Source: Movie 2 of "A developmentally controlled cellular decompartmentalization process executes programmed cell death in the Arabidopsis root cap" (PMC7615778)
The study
The authors use live confocal imaging of Arabidopsis thaliana root tips to follow subcellular changes while lateral root cap (LRC) cells undergo developmentally controlled programmed cell death, in wild type and in a mutant lacking the transcription factor SOMBRERO.

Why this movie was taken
It is part of the wild-type description. A 4-day-old Col-0 seedling, with no drug treatment described, expresses two markers: pPASPA3::NLS-TdTOMATO (red fluorescent protein targeted to the nucleus, magenta) and pTATD::SP-mTFP1-KDEL (pH-stable fluorescent protein in the ER lumen; green in the paper's figure, here apparently a blue-to-green-to-yellow intensity scale). The distalmost LRC cells are the ones to watch. Single merged panel, maximal Z-projection; root growth was compensated for by registration. The printed clock runs from 00:00:00 to 00:45:00 (read as h:min:s) over 16 frames, about 3 min apart. No scale bar is visible in the frames shown.

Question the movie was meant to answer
As an LRC cell dies, where are the nuclear and ER-lumen markers, does their distribution change, and how do any changes relate in time?

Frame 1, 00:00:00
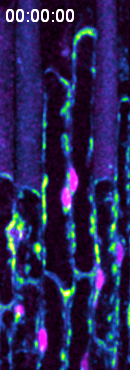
The lateral root cap (LRC) is a short-lived sheath around the root tip. As the root grows, its oldest cells, at the shootward edge, reach the end of their life and die by a developmental programme. SOMBRERO helps drive that programme, and PASPA3 is known from other work as a gene switched on in cells preparing to die. The two markers test compartment integrity: NLS-TdTOMATO should stay in the nucleus while the nuclear boundary holds, and mTFP1-KDEL should stay in the ER lumen. Because mTFP1 is pH-stable, it should remain visible even if acidic vacuolar sap mixes with cytoplasm.

The two long central cells are still intact. Each has a large, marker-free vacuole that presses the ER into a thin, beaded cortical layer, and two compact nuclei, probably one from each cell, lie against their shared boundary. PASPA3 reporter expression suggests that they are already competent to die.

Flanking them, cells in neighbouring files are filled by a faint, even haze, without a distinct nucleus or ER outline. They have probably died already, their compartments mixed, whereas the rootward cells below them keep sharply confined ER and, in several, nuclei. Death therefore appears staggered between files, and the central pair are the likely next candidates.

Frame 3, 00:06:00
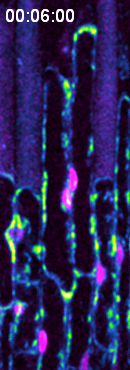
The two central cells are still alive and compartmentalised. Their ER is being reshaped mainly along the shared boundary, where patches shift, thin out and gather near the shootward shoulder of the shorter cell. Along each cell's outer wall the patches stay almost in place, and the thick ER caps at the cell ends and the nuclei barely move. ER movement in plants depends largely on actin and myosin (PMC4033215), so the rearrangement probably means that at least one of the pair is still metabolically active; in projection, the shared boundary cannot be divided between the two cells. At 3-minute sampling, individual patches cannot be followed reliably.

No barrier has visibly failed. NLS-TdTOMATO remains concentrated in both nuclei, the ER marker stays at the periphery, and the large vacuoles remain free of either, as expected if the tonoplast is intact. ER in several younger rootward cells rearranges more than that along the outer walls of the central pair, so such movement is not in itself a sign of approaching death.

The flanking cells keep the same even haze of both markers with no ER structure re-forming, which fits the earlier reading that they are already dead.

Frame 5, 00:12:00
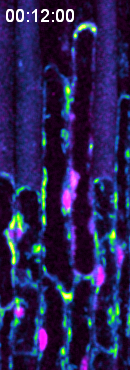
The taller central cell has begun to die, and its nuclear boundary and its ER lose their contents together as far as 3-minute sampling can tell. At 00:09:00 NLS-TdTOMATO was still concentrated in its nucleus, but a trace already tinted the cortical layer and ER patches along the rootward part of the shared wall had faded. By 00:12:00 that nucleus is dimmer and ragged, the marker has spread in a thin layer along both sides of the cell, forming local swellings, and mTFP1 overlying the nucleus has nearly doubled, as expected if ER contents are reaching the nucleoplasm. The large central space stays dark, so NLS-TdTOMATO has entered the cortical cytoplasm but not the vacuole, which suggests that the tonoplast still holds.

The nuclear envelope is continuous with the ER, so one loss of membrane integrity could release both markers. Failed nuclear import could contribute to the spread of TdTOMATO, but would not explain mTFP1 entering the nuclear region. The ER cap at the shootward end and a few side patches persist, so ER loss is uneven along the cell.

The shorter neighbour keeps a compact, marker-filled nucleus. This supports one nucleus per cell and shows that death is timed cell by cell.

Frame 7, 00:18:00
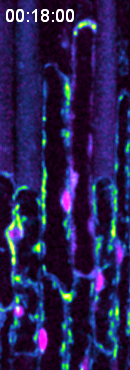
The dying taller cell is completing the loss of ER order along its sides, while its vacuole still appears closed. By 00:15:00 the last discrete ER patches there had given way to a smooth, thin layer carrying NLS-TdTOMATO and weak mTFP1. The nuclear concentration dropped sharply by 00:15:00 and persists as a diffuse remnant, in which both markers overlap. ER contents are thus probably spreading through the same cytoplasm and nuclear space as the nuclear marker. This continues a release that began together with the nuclear one, although overlap with the neighbour's ER in projection limits how finely the two can be ordered. In living root cap cells the nuclease BFN1 is held in the ER and is released at death to degrade nucleic acids (PMC11556792), so such mixing would bring enzyme and substrate together; no nuclease is imaged here.

The shootward ER cap persists with its bright spots almost fixed, so ER breakdown is uneven along the cell. The dark central space shows that the tonoplast has held, without visible mixing, for at least 6 minutes after nuclear release became obvious.

The shorter cell keeps a compact nucleus and patchy ER. Its patches on the shared side now shift less than before, whereas those on its outer wall have hardly moved since the start.

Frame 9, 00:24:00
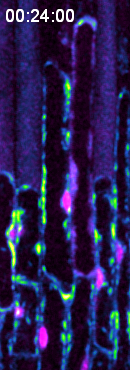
The dying taller cell is losing its last ER compartment, while its tonoplast still appears to hold. In the shootward cap, the bright mTFP1 spots shrink and dim step by step through 00:21:00, leaving an even layer of mixed mTFP1 and NLS-TdTOMATO with only small spots by 00:24:00. Leakage of ER contents into the cytoplasm probably explains this: bleaching should also dim neighbouring cells' ER, which stays bright, and mTFP1 is pH-stable. ER integrity therefore seems to fail unevenly, lasting longest in the cap.

The nuclear remnant has smoothed into a spindle-shaped swelling in which both markers mix, as expected once the nuclear marker is no longer retained. The vacuole remains dark, so it has outlasted the first obvious nuclear release by at least 12 minutes.

The shorter cell keeps its compact nucleus, and its ER patches stay nearly fixed while those in some younger cells rearrange. Because its outer-wall ER was already this still at the start, and some living neighbours have equally steady ER, stillness alone does not show that its streaming is failing.

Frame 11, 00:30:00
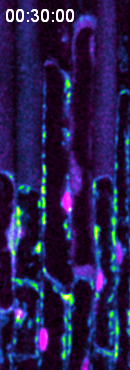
The dying taller cell has lost its last visible ER compartment, and its remains are now reorganising around a vacuole that still excludes both markers. One ER spot survives in the shootward cap at 00:27:00; by 00:30:00 the cap is a thicker, dimmer haze. The rootward cytoplasm and nuclear remnant have also swollen and paled, while the side layers have thinned. Water entry diluting the cytoplasm, or vacuole shrinkage letting cytoplasm collect at the ends, could explain this. Either suggests a changing but unruptured tonoplast, about 18 minutes after nuclear release became obvious.

A second death has begun in the leftmost file, in the living cell directly rootward of a dead one. By 00:27:00 NLS-TdTOMATO tints its cell ends and its rootward ER strand has shortened, while bright ER remains around its nucleus; by 00:30:00 the nucleus is a pale swelling mixed with mTFP1. Nuclear and ER leakage again overlap in time.

The shorter central cell is showing its first sign of the same failure. Its nucleus still concentrates NLS-TdTOMATO, but by 00:30:00 the marker tints the cytoplasm at its shootward tip, away from its dying neighbour, and ER patches along the shared side have begun to dim and break into beads. Nuclear retention has probably started to weaken before the nucleus visibly empties.

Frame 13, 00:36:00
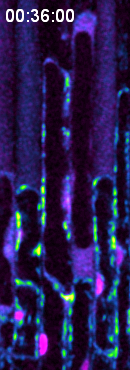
The shorter central cell now loses nuclear retention outright, while part of its ER still holds its contents. NLS-TdTOMATO at its shootward tip strengthens to 00:33:00 with the nucleus still concentrated, but by 00:36:00 only a pale, elongated smear mixed with mTFP1 remains. Nuclear emptying is therefore a slow leak followed by rapid loss within about 3 minutes. ER loss runs alongside it: patches on both sides keep fading, though discrete mTFP1-filled beads persist. The sequence does not show the nucleus failing before the ER, only that some ER pockets outlast it. The emptying comes 24 minutes after that of the taller cell.

In the taller cell, mixed cytoplasm steadily fills both ends as the side layers thin and the nuclear remnant almost disappears. The rootward pool alone deepens about two and a half times from 00:30:00, leaving a smaller, smooth-ended vacuole that still excludes both markers. The shape suggests a shrinking but intact tonoplast. Water may pass from vacuole to cytoplasm, with cytoplasm from the sides also draining into the pools, since they grow without dimming.

The dying cell in the leftmost file has lost its ER pattern, and its swollen nuclear remnant and rootward end now hold mixed haze, so this reorganisation probably recurs.

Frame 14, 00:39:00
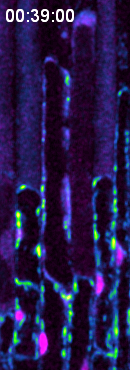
The taller cell's tonoplast has most likely ruptured, about 27 minutes after nuclear release became obvious. The vacuole excluded both markers at 00:36:00; by 00:39:00 the rootward pool of mixed cytoplasm and its smooth boundary are gone, and a faint NLS-TdTOMATO haze fills the former vacuole. A small cytoplasmic volume diluting into vacuolar sap would explain this, although the plasma membrane may also be leaking. mTFP1 tolerates acid, so its faintness probably reflects dilution or loss rather than quenching. The shootward cap still holds some concentrated cytoplasm, so mixing is incomplete and may have begun rootward.

The dying cell in the leftmost file is collapsing too, only about 12 minutes after its nuclear leakage was seen. Haze now fills its central space, but a large, pale nuclear remnant and a little of its rootward pool still stand out, so its contents are also only partly mixed. The delay to vacuolar collapse therefore seems to vary between cells.

In the shorter central cell, mTFP1 is spreading into smooth cytoplasm as ER beads fade and the nuclear smear loses TdTOMATO dominance. Its vacuole remains closed.

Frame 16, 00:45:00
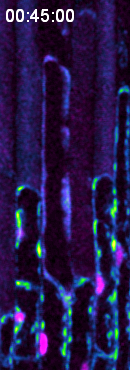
The shorter central cell has now lost its last distinct ER compartments, while the taller cell completes its collapse. In the shorter cell, the beads along both sides give way to smooth mixed cytoplasm by 00:42:00. One mTFP1-filled pocket at its shootward shoulder, and the bright ER cap at its pointed rootward end, last until then; by 00:45:00 the shoulder pocket is gone and the cap has faded to a pale mixture, though cells below may contribute to the cap. This is about 9 minutes after its nucleus emptied and 15 after TdTOMATO first tinted its cytoplasm. Younger neighbours keep bright ER, so bleaching is unlikely. ER contents therefore again escape unevenly, lasting longest near the cell ends. Its vacuole still excludes both markers, so its tonoplast has probably not yet failed.

The taller cell's concentrated shootward cap disappears by 00:42:00, leaving a thin rim and an even, faint haze; this supports tonoplast rupture followed by nearly complete mixing. The leftmost dying cell's nuclear remnant also disperses into its haze.

Across the movie, nuclear and ER containment begin to fail together within the sampling interval, the ER empties unevenly over many minutes, and vacuolar collapse comes last. The shorter cell's collapse falls beyond the recording.

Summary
Lateral root cap cells die by losing the boundaries between their internal compartments, and neighbours die at different times. At 00:00 the two central cells held NLS-TdTOMATO in compact nuclei and mTFP1-KDEL in beaded cortical ER, around marker-free vacuoles. The flanking shootward cells, filled with an even haze, were probably already dead.

The taller central cell showed a trace of nuclear marker in its cytoplasm, and fading side ER, at 00:09; by 00:12 its nucleus was emptying and mTFP1 had risen over it. Its lateral ER patches were lost by 00:15, but ER in its shootward cap lasted until about 00:27–00:30. Mixed cytoplasm then pooled at both cell ends around a shrinking vacuole. Between 00:36 and 00:39 the tonoplast probably ruptured, and by 00:42 mixing was nearly complete.

A cell in the leftmost file began leaking nuclear marker by 00:27 and was collapsing by 00:39. The shorter central cell leaked nuclear marker into its cytoplasm by 00:30, emptied its nucleus between 00:33 and 00:36, and lost its last distinct ER by 00:45, with its vacuole still closed. Younger rootward cells kept nuclei and ER intact.

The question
Both markers begin confined, then leave their compartments, share the cortical cytoplasm, and finally spread through the cell. Nuclear release and ER leakage begin together within the 3-minute sampling, in keeping with the continuity of nuclear envelope and ER. The ER then empties unevenly: pockets near the cell ends outlast nuclear emptying by 9 to 18 minutes. Entry into the vacuolar space is clearly later, 27 minutes after obvious nuclear release in the taller cell and about 12 in the leftmost one.

The movie answers the distribution question clearly and the timing question partly. Three-minute sampling and projection hide any short lag between nuclear and ER leakage, only three deaths are followed, and tonoplast rupture is inferred from marker exclusion. Marker release shows lost retention, not the molecular cause.

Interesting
1. Cytoplasm pools at the cell ends before collapse (taller cell, 00:30–00:36; suggested in the leftmost cell). Water may be leaving a still-intact vacuole, or cortical support may be failing. Pooling is clear in one cell; its cause is uncertain. Test: image tonoplast and plasma membrane markers in 3D, measure volumes, and vary external osmolarity.

2. Nuclear marker leaked into the shorter cell's cytoplasm by 00:30, while its nucleus still looked full, and the nucleus then emptied within about 3 minutes. A small early opening of the envelope, or failing import, could precede full breakdown. Confidence is moderate: the leak is clear at the shootward tip, but the bright nucleus is near display saturation, so early loss from it is hard to measure. Test: second-scale imaging with unsaturated nuclear, envelope and import reporters.

3. The flanking dead cells kept a haze of both markers for 45 minutes, although the displayed mTFP1 haze fell by about a third while several younger cells' ER changed little. The corpses are therefore not rapidly emptied, but may be slowly losing contents. The plasma membrane or wall may retain protein while degradation or leakage is slow; bleaching of the haze is not excluded. Test: propidium iodide entry, FRAP between corpse and surroundings, and longer imaging in protease or nuclease mutants.

